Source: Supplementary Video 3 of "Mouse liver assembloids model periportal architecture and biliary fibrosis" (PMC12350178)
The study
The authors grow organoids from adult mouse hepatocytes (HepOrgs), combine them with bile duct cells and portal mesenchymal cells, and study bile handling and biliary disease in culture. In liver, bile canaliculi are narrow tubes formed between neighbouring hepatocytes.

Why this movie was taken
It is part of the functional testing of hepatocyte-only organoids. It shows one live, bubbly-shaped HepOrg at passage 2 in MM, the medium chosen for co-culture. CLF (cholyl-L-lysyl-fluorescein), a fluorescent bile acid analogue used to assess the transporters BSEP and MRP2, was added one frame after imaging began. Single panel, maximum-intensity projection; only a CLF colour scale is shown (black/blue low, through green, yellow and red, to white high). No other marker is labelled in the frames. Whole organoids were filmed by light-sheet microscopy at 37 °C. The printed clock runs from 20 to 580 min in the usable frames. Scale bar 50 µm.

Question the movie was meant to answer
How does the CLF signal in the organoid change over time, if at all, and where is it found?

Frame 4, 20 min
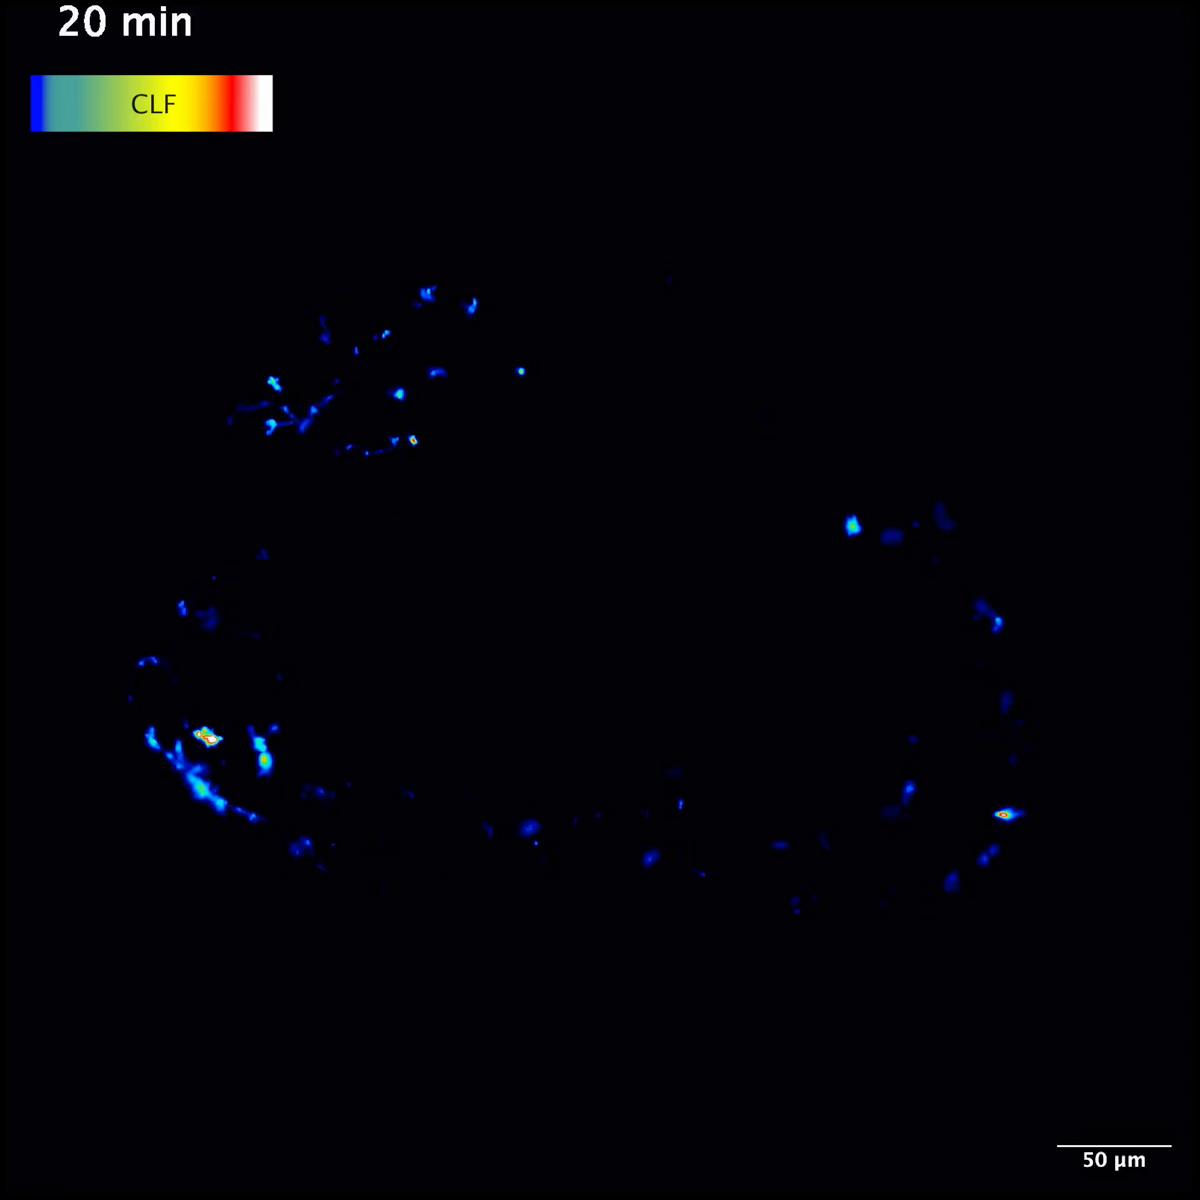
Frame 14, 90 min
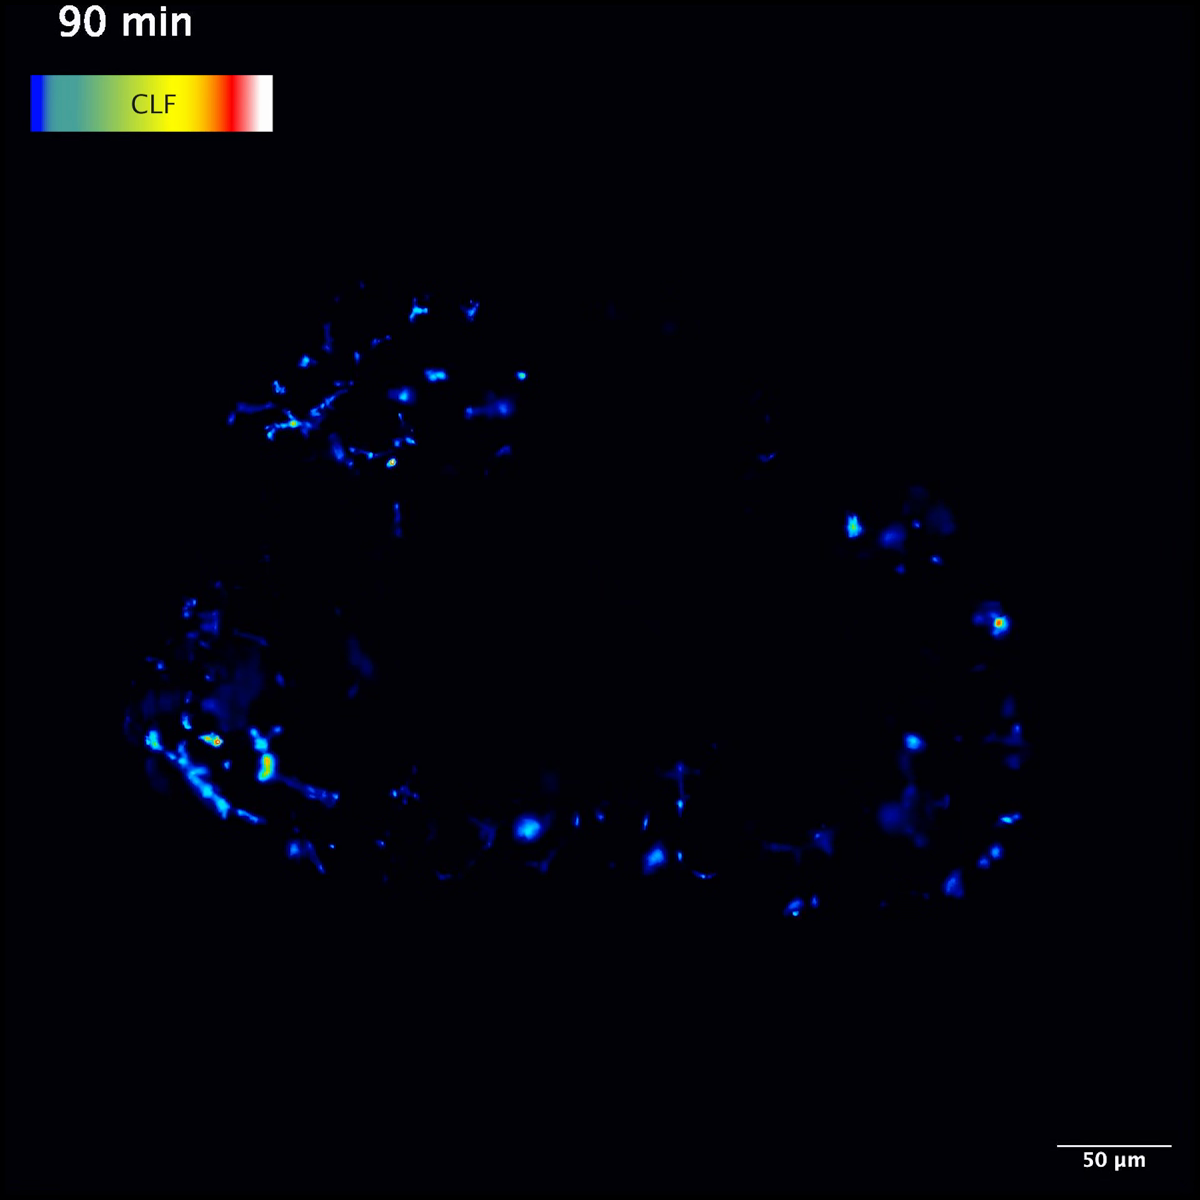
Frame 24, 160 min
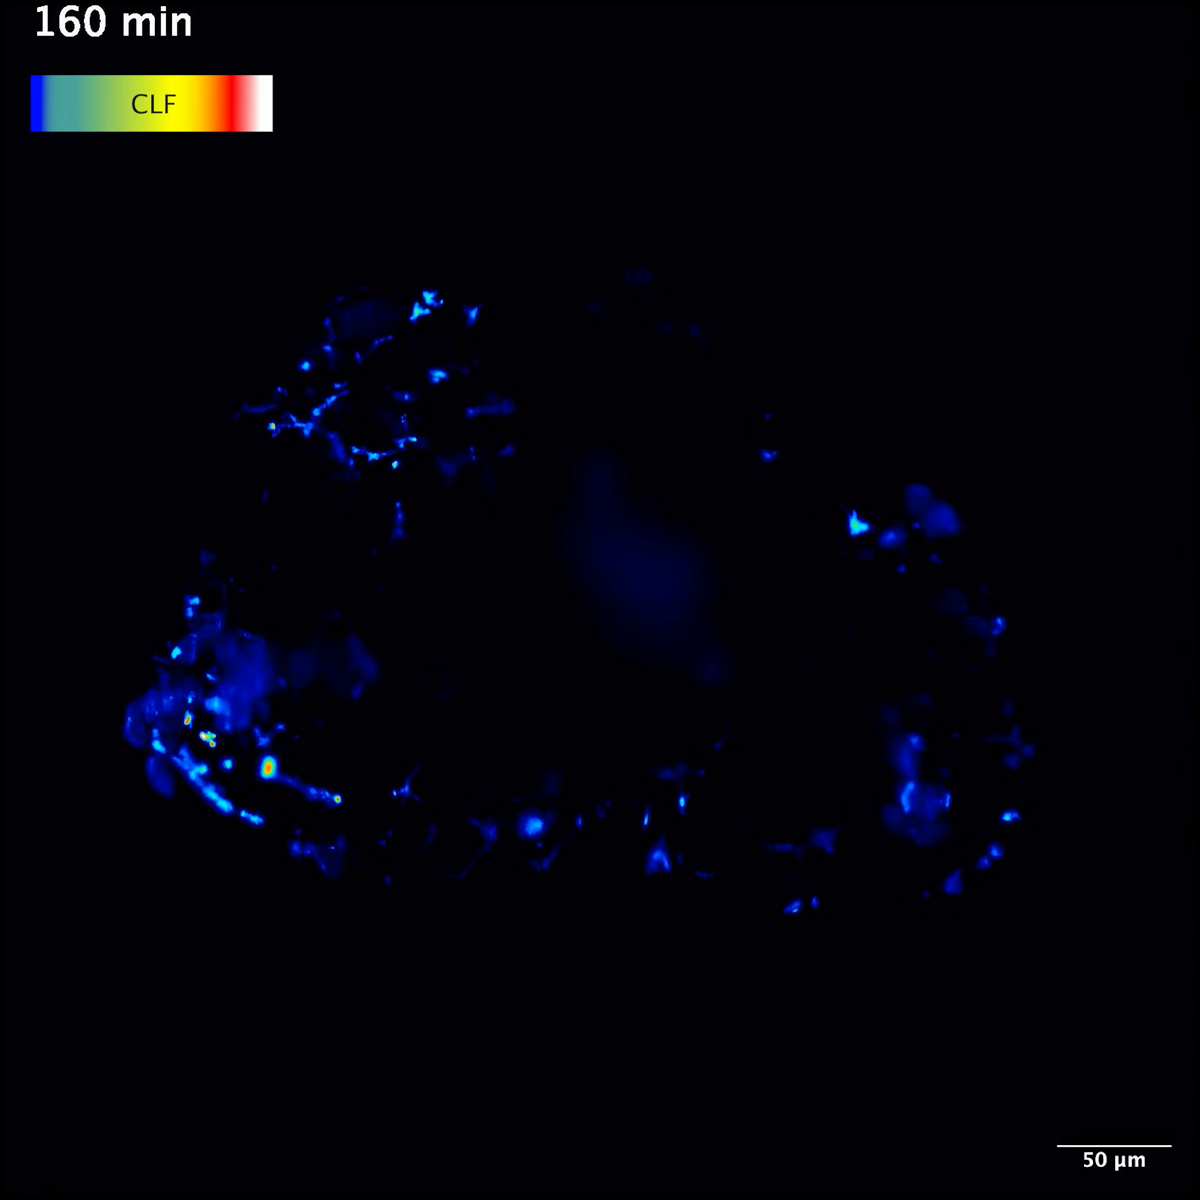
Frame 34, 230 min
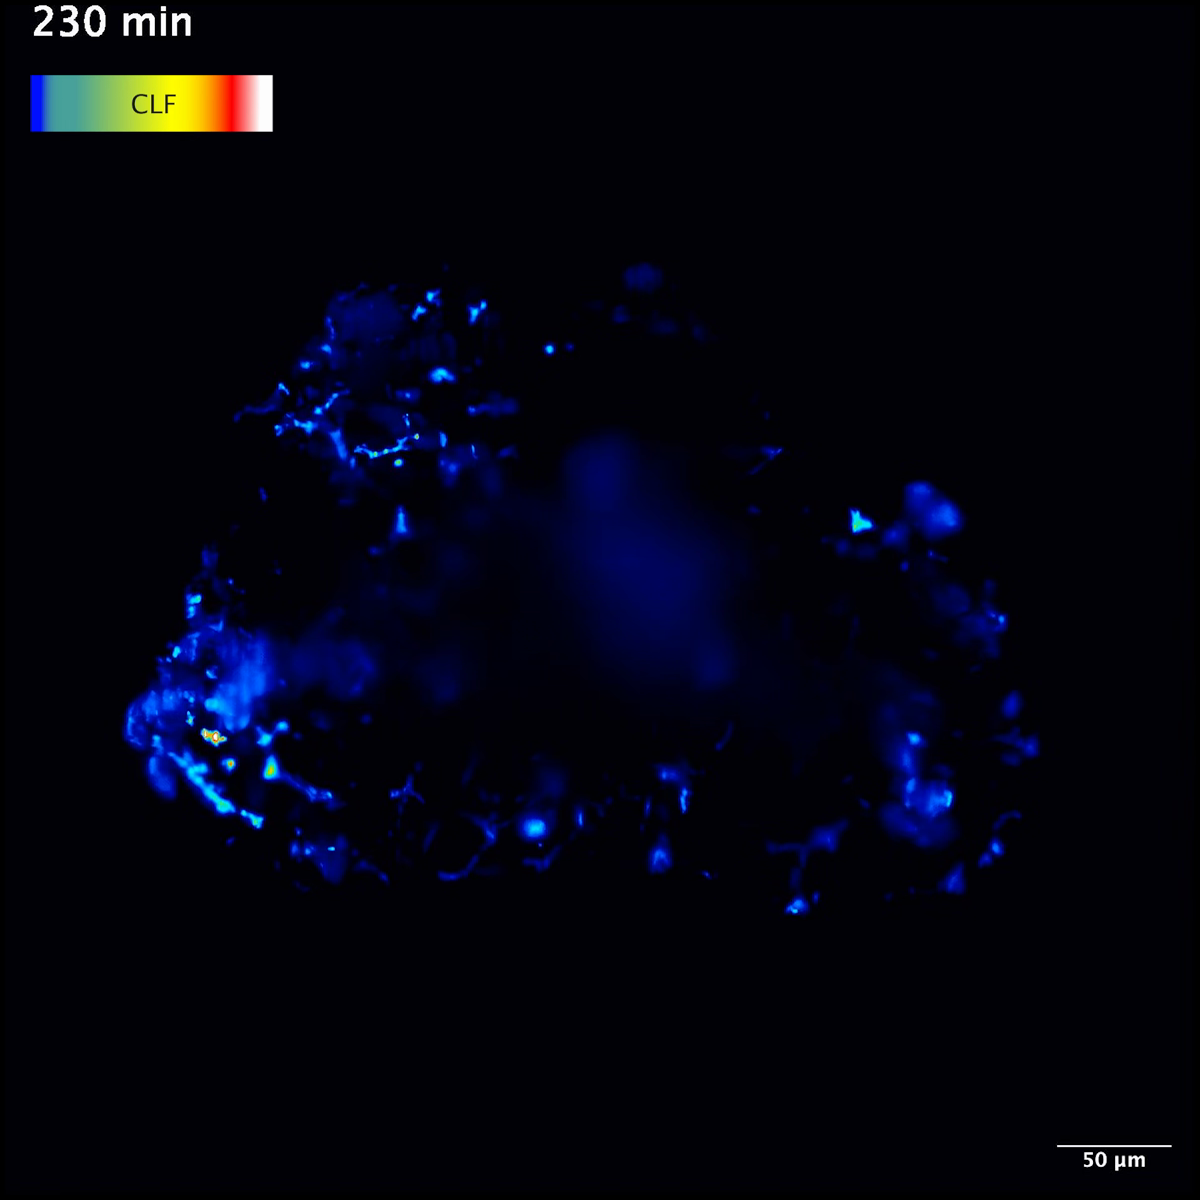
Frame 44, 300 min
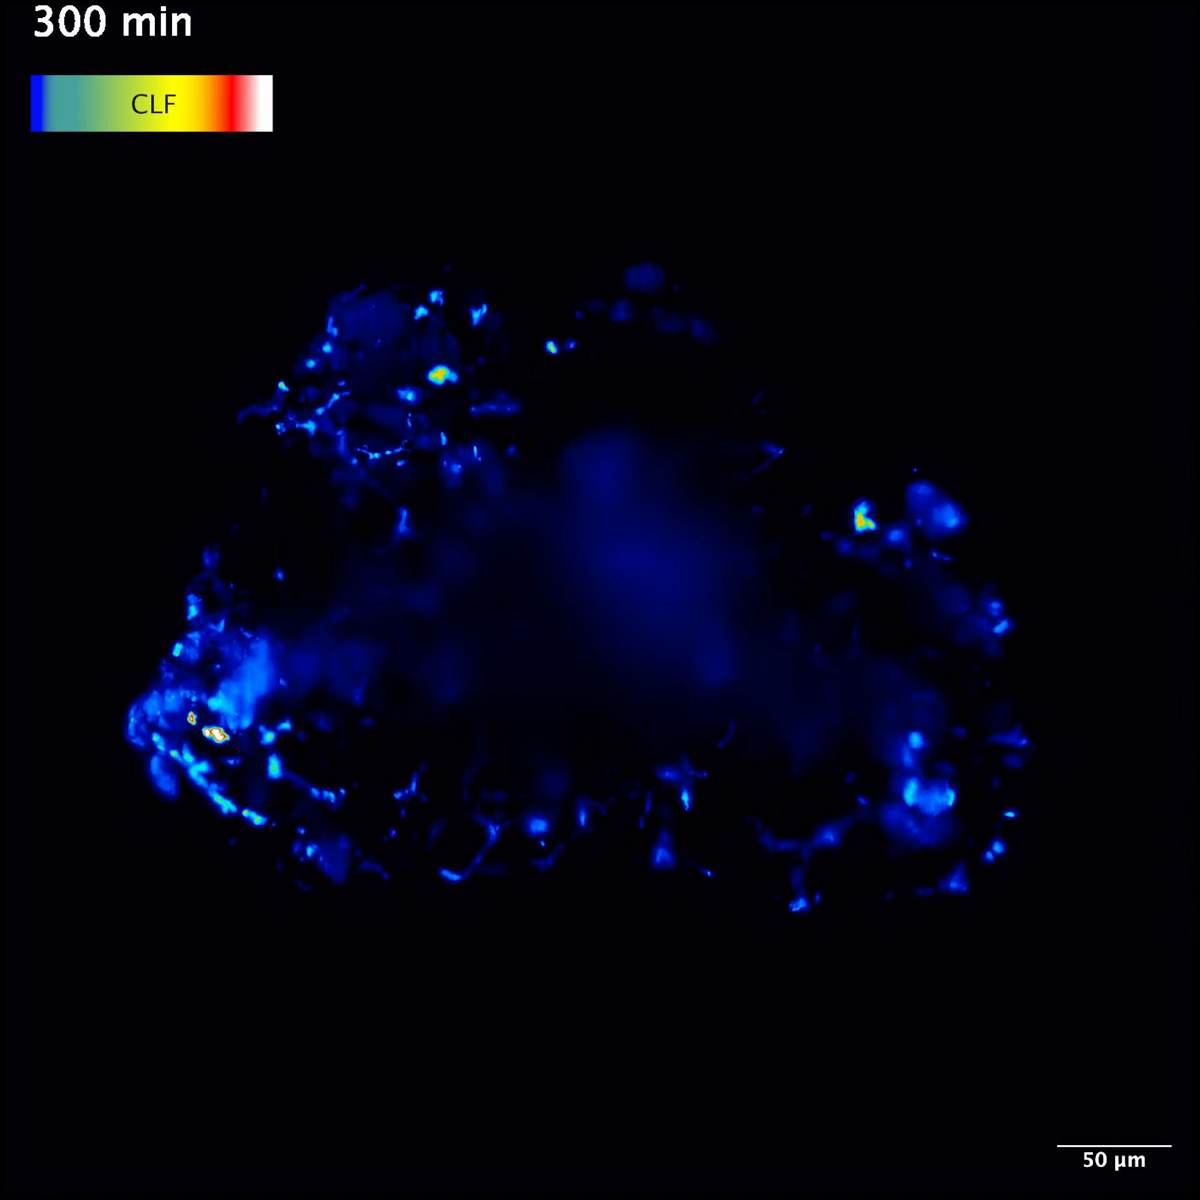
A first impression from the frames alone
One upper-lobe pocket switches on and off several times in the first 2-3 hours, before it becomes a stable dilated store. In the sheets this site is faint at 20 min, flares to a large intense patch at 30 min, and is almost absent at 40. It is present at 60, weak or absent at 80, back at 90-130, weaker at 140 and present at 160. The same place becomes the lobe's largest pocket at 280-330 min, shrinks by 440 and enlarges again by 580. The notes describe only the late growth. Bleaching cannot give return at a fixed site while neighbouring branches stay lit. Repeated filling and expulsion fits, as reported for contracting canalicular pockets in other hepatocyte cultures. If so, the movie may record a change from short emptying cycles to long retention as dye load rises, like a pump that begins to fail or whose outlet narrows. Sampling is too coarse to give a period.

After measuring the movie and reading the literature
Bile pockets in liver organoids repeatedly empty, refill
In one mouse liver organoid fed a glowing bile acid, a small bile pocket lost most of its glow and regained it seven times in ten hours, both early and late, as did 19 of 66 pockets at least once, which fits known contractions of bile channels rather than a switch to permanent storage.

First, what could not be run: raw z-stacks, a wall or myosin reporter, inhibitors and faster sampling. So mechanism is untested. And one result went against the finding: the "stable" store empties again.

Hepatocytes pump CLF into canaliculi, where it should collect. The first reader saw an upper-lobe pocket blink for hours and then become a lasting store. The file holds 57 real time points 10 min apart. At this fixed site the index ran 1.5, 10.7, 1.9, 6.4, 4.2, 5.9, 1.5 from 20 to 80 min, then fell again at 140. During the three deepest early drops, 0 of 23, 1 of 28 and 1 of 30 other pockets fell as far. Bleaching, drift and whole-field dimming do not explain this.

The pocket grew until 300 min and held to about 410. It then dropped at 440, 470 and 490 before its maximum at 580. The fall from 9.2 to 3.0 at 460-470 was matched by 0 of 49 other pockets. In all it made seven drop-and-recover events, four early and three late.

It is not special: 19 of 66 pockets dipped and recovered at least once, 7 three times or more, and 47 never. Haze control sites gave 0 dips in 141 frames. Similar pockets occur in a CMFDA organoid and CLF assembloids, less securely in Video 13; the phosphatidylcholine and 5-CFDA movies gave none, but are imperfect controls.

Do deep dips become rarer? In this organoid, yes, modestly: 4.5%, 2.2%, then 1.4% of eligible site-frames. Of 14 pockets measurable at both ends, 6 fell, none rose and 8 tied, and injected dips were found as well late as early. But no clear decline appears in any of three other movies, and the target itself resumed emptying. A failing pump or narrowing outlet is therefore not supported; its cause was never tested.

The likely cause is ordinary canalicular motility. HepaRG canaliculi open and close every 20-30 min and discharge their contents, and mouse hepatocyte cultures show repeated swelling and collapse. Contraction and junctional leak cannot be told apart here, and dye lost has no consistent recipient.

The source paper shows this organoid as two stills. Its other CLF panels that I opened, Fig. 3l and Extended Data Figs. 2, 9 and 11, show stills, short series or percentages of structures, with no pocket trace. What is left as new is the setting only. A practical point, inferred: one still may catch a working pocket empty.

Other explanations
1. Change from short emptying cycles to long retention, by rising dye load or pump failure: about 12%. Against: the target empties again at 440, 470 and 490 min; dips per site rise in CLF Video 12 (0.36 to 0.64), are flat in Video 13 (1.02 to 1.08) and fall only a little in CMFDA Video 4 (0.93 to 0.78); no dose series. For: no deep target dip from 150 to 430 min; over all pockets of the main movie the dip rate per eligible site-frame falls from 4.5% (12/268) to 2.2% (12/538) to 1.4% (9/660). In 14 pockets measurable both early and late, 6 fell, 0 rose, 8 tied (p 0.03; site bootstrap of the difference 0.5 to 6.1 percentage points). Injected late dips were found as readily as early ones, so rising haze alone does not explain the fall. So fewer deep dips later is a modest result in one organoid; pump failure or outlet narrowing as the cause is untested.
2. Junctional leak or rupture rather than contraction: about 25% as mechanism, included in the best explanation. Looks the same at 10 min.
3. Missing z-slices, focus or illumination: about 7%. Pockets do not dip together, but the stacks are unavailable.
4. Overlap in projection, or drift: about 5%. Fixed position and shape argue against it.
5. Bleaching: excluded as the whole cause, because signal returns.
6. SiR-actin, labelled in this organoid (Fig. 2e), altering motility: not testable.

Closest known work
Nearest: PMC4867683 (opened, passages). Untreated HepaRG canaliculi open and close every 20-30 min, normal human hepatocytes move similarly; contents are evacuated, with MLC2/ROCK/MLCK control, and cholestatic drugs make them static. Same: repeated filling and emptying. Differs: 2D human cultures, phase contrast at 1 min.
PMC4743477 (opened in full): summarises Reif 2015, repetitive swelling and collapse in mouse hepatocyte cultures for about 30 h after plating, then narrower, steadier lumens. Reif itself was not opened.
PMC10481669 (opened, passages): pressure, dilation and bulkheads, 3D organoids; cites actomyosin-driven regurgitation; no repeated CLF cycles in the passages.
PMC8185093 (opened, passages): CLF moves from canaliculi to bile tissue between 30 min and 6 h in mouse organoids; no pulsing in the passages.
PMC8272035, PMC9930133: abstracts seen in search only.
Left as new: only the setting, pocket-by-pocket fluorescent bile acid loss and return in a passaged adult mouse hepatocyte organoid without ducts.

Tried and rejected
Frame repeats removed; clock uniform. Drift: 1.2 px or less per step. Global dimming: correlation with the median of other pockets after 30 min is 0.22; an earlier 0.48 included common early filling and used an off-centre ROI, which also missed the 470 min dip. The strict detector misses the 40 min dip because 20 min is equally dim; a simple drop-and-recover rule finds it. Haze as the reason for fewer late dips: rejected by injection (92% early, 98% late recovered), though the haze null has only 4 sites and is smoothed, so it is a weak control. Decline tested at nine thresholds and by paired sites: present in this movie, not in the other CLF movies. Videos 1 and 5 give zero dips, but Video 1 shows patches and cell bodies and Video 5 fades by about 345 min, so they are imperfect controls. No consistent recipient of lost dye. Ball-shaped organoid Video 2 and failed-transport Videos 14 and 16 were not opened, because the five-movie limit was used.

